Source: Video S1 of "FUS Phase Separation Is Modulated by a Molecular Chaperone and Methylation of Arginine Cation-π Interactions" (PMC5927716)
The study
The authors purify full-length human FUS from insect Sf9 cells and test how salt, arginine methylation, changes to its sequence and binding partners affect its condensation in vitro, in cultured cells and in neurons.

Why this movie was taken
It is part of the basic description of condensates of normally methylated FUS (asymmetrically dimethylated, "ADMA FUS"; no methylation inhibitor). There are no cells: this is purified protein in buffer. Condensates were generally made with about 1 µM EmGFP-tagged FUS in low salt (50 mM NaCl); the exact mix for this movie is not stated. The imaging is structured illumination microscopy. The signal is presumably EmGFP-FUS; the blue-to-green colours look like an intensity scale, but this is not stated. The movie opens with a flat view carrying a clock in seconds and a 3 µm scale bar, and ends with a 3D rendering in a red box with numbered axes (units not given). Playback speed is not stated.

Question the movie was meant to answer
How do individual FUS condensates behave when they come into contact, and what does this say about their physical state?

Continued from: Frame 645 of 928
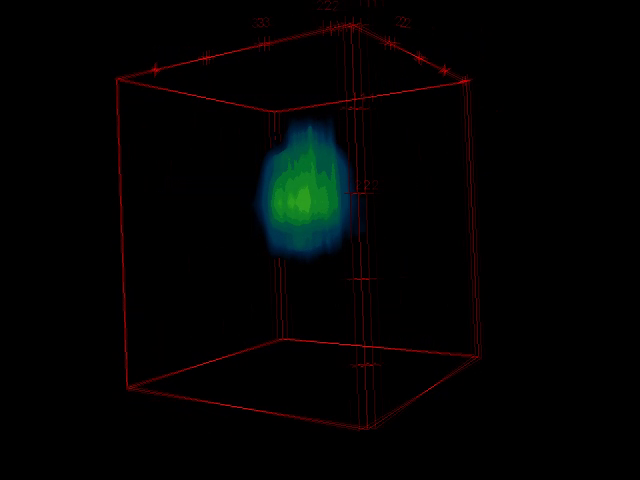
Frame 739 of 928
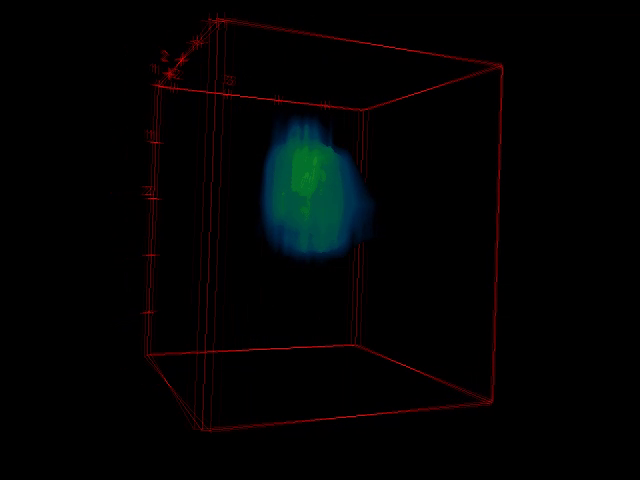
The FUS condensate is still one fixed volume, turned by roughly another 130°, so nothing here reports flow, hardening or loss of protein. With the earlier views this makes nearly a full turn, and the main body keeps a similar width from every side, with no second core or lasting waist. That is what complete liquid coalescence should leave, if this is the condensate that was timed.

The strong signal first stretches into a tall column, then dims abruptly and appears concentrated toward the stepped end. Because it moves with viewing angle and rendering, my earlier claim that it settles at one depth was too firm; it shows neither the drop's thickest level nor a FUS-rich subdomain.

The faint skirt stays along one visible side for the whole of this turn and broadens. Anything fixed to one flank would stay on one side for up to half a turn, so this alone cannot tell a smear from a small neighbouring droplet or a dim FUS fringe. No separate round body appears in it, which leans toward motion between slices, but only weakly.

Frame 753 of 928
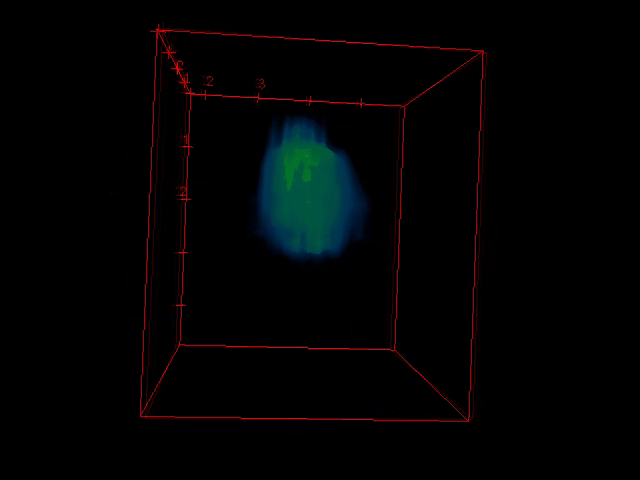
The FUS condensate is still one fixed volume, turned only slightly further (roughly 20–30°), so nothing here reports flow, hardening or loss of protein. The main body stays a single mass of nearly unchanged width, with no second core or waist, which adds little to the evidence for complete fusion from the earlier full turn.

The strongest signal stays near the stepped end but shrinks and splits from one broad patch into two prongs. Because a small change of angle is enough to do this, it probably reflects how the rendering layers the data, not separate FUS-rich domains inside the drop.

The faint skirt remains on one flank and draws in slightly, while a much weaker fringe shows low on the opposite flank. Dim signal on both sides fits blur or smear around one condensate better than a small neighbouring droplet, though a dilute FUS fringe can't be ruled out.

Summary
Purified FUS forms protein-dense condensates in which, according to other work, arginine–tyrosine cation-π contacts and other weak bonds hold molecules together while letting them exchange partners (PMC6018615). In the first 2.5 s one condensate wanders around a neighbour that stays put, probably on the glass. Over fractions of a second its spread, about 0.2–0.3 µm² per second as a diffusion coefficient, fits Brownian motion; over about a second it travels somewhat farther, so a weak flow may add. It retreats from gaps of about half a micrometre and comes into apparent contact at about 2.7 s, with both bodies still round, but wanders off again to nearly 1.5 µm between centres. At about 3.5 s it closes and a FUS-dense neck forms. The neck widens from about 0.5 to 0.8 µm within roughly 0.2 s, and by about 4.5 s the waist has almost gone, leaving an egg-shaped body. Surface tension probably drives this flow against a viscous interior. The length-to-width ratio then falls from about 1.5 near 6 s to just under 1.2 at 9 s and about 1.1 at 10 s. The later 3D rendering is an untimed still volume: a single body without a lasting waist, its depth probably stretched by poor axial resolution.

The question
When they meet, these FUS condensates fuse and relax toward one round body, so they behave as viscous liquid droplets rather than set gels. The movie answers this clearly for this pair, but only partly for the physical state in general. Frame 83 shows apparent contact before fusion. Frames 83–177 cover the parting, neck formation and widening, 177–271 the rounding, and 271–319 its slow tail. The 3D views (415–753) support a single fused body, but their time and identity are unstated. In the companion movie of hypomethylated FUS, a tumbling pair instead keeps its centres about 0.9 µm apart and its waist until about 23 s on its clock, which shows what a failure to relax looks like. With one pair in each movie, this contrast illustrates an effect of methylation but cannot establish it. One event cannot exclude some elasticity, later hardening or pinning to glass, and single-label imaging does not prove mixing.

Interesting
1. Fusion starts about 0.8 s after the first apparent contact, and in between the mobile condensate keeps moving sideways and away. The first meeting was therefore probably unbonded: a pass at a different height, or a buffer film or surface charge that kept the surfaces apart. Confidence is low as to which. Optical tweezers could hold pairs together at matched height while salt is varied.

2. Elongation decays over roughly 3 s in a drop about 1.5 µm across that formed from droplets about 0.5–0.7 µm in radius, or about 5 s per µm of radius. In optical tweezers, suspended full-length FUS droplets without crowders fused at about 0.2 s per µm (PMC6406554). Glass contact, the tag, buffer, methylation or age could explain the difference, and in other condensates a purely viscous model mispredicts fusion times (PMC8514506), so a viscosity should not be read from this rate. Confidence is moderate that rounding is slow, low as to why. Fusing many trapped pairs of different sizes would test whether time scales with size, and methylation could be varied in the same assay.

3. One condensate stays anchored while the other roams, and after fusion the narrower end nearly holds its place. Local adhesion may pin the drop and slow its rounding, although a stiffer, older condensate might also hold its end. Confidence is low to moderate. Passivated glass and two-colour fusion with photobleaching recovery would separate pinning from unequal fluidity and show mixing directly.

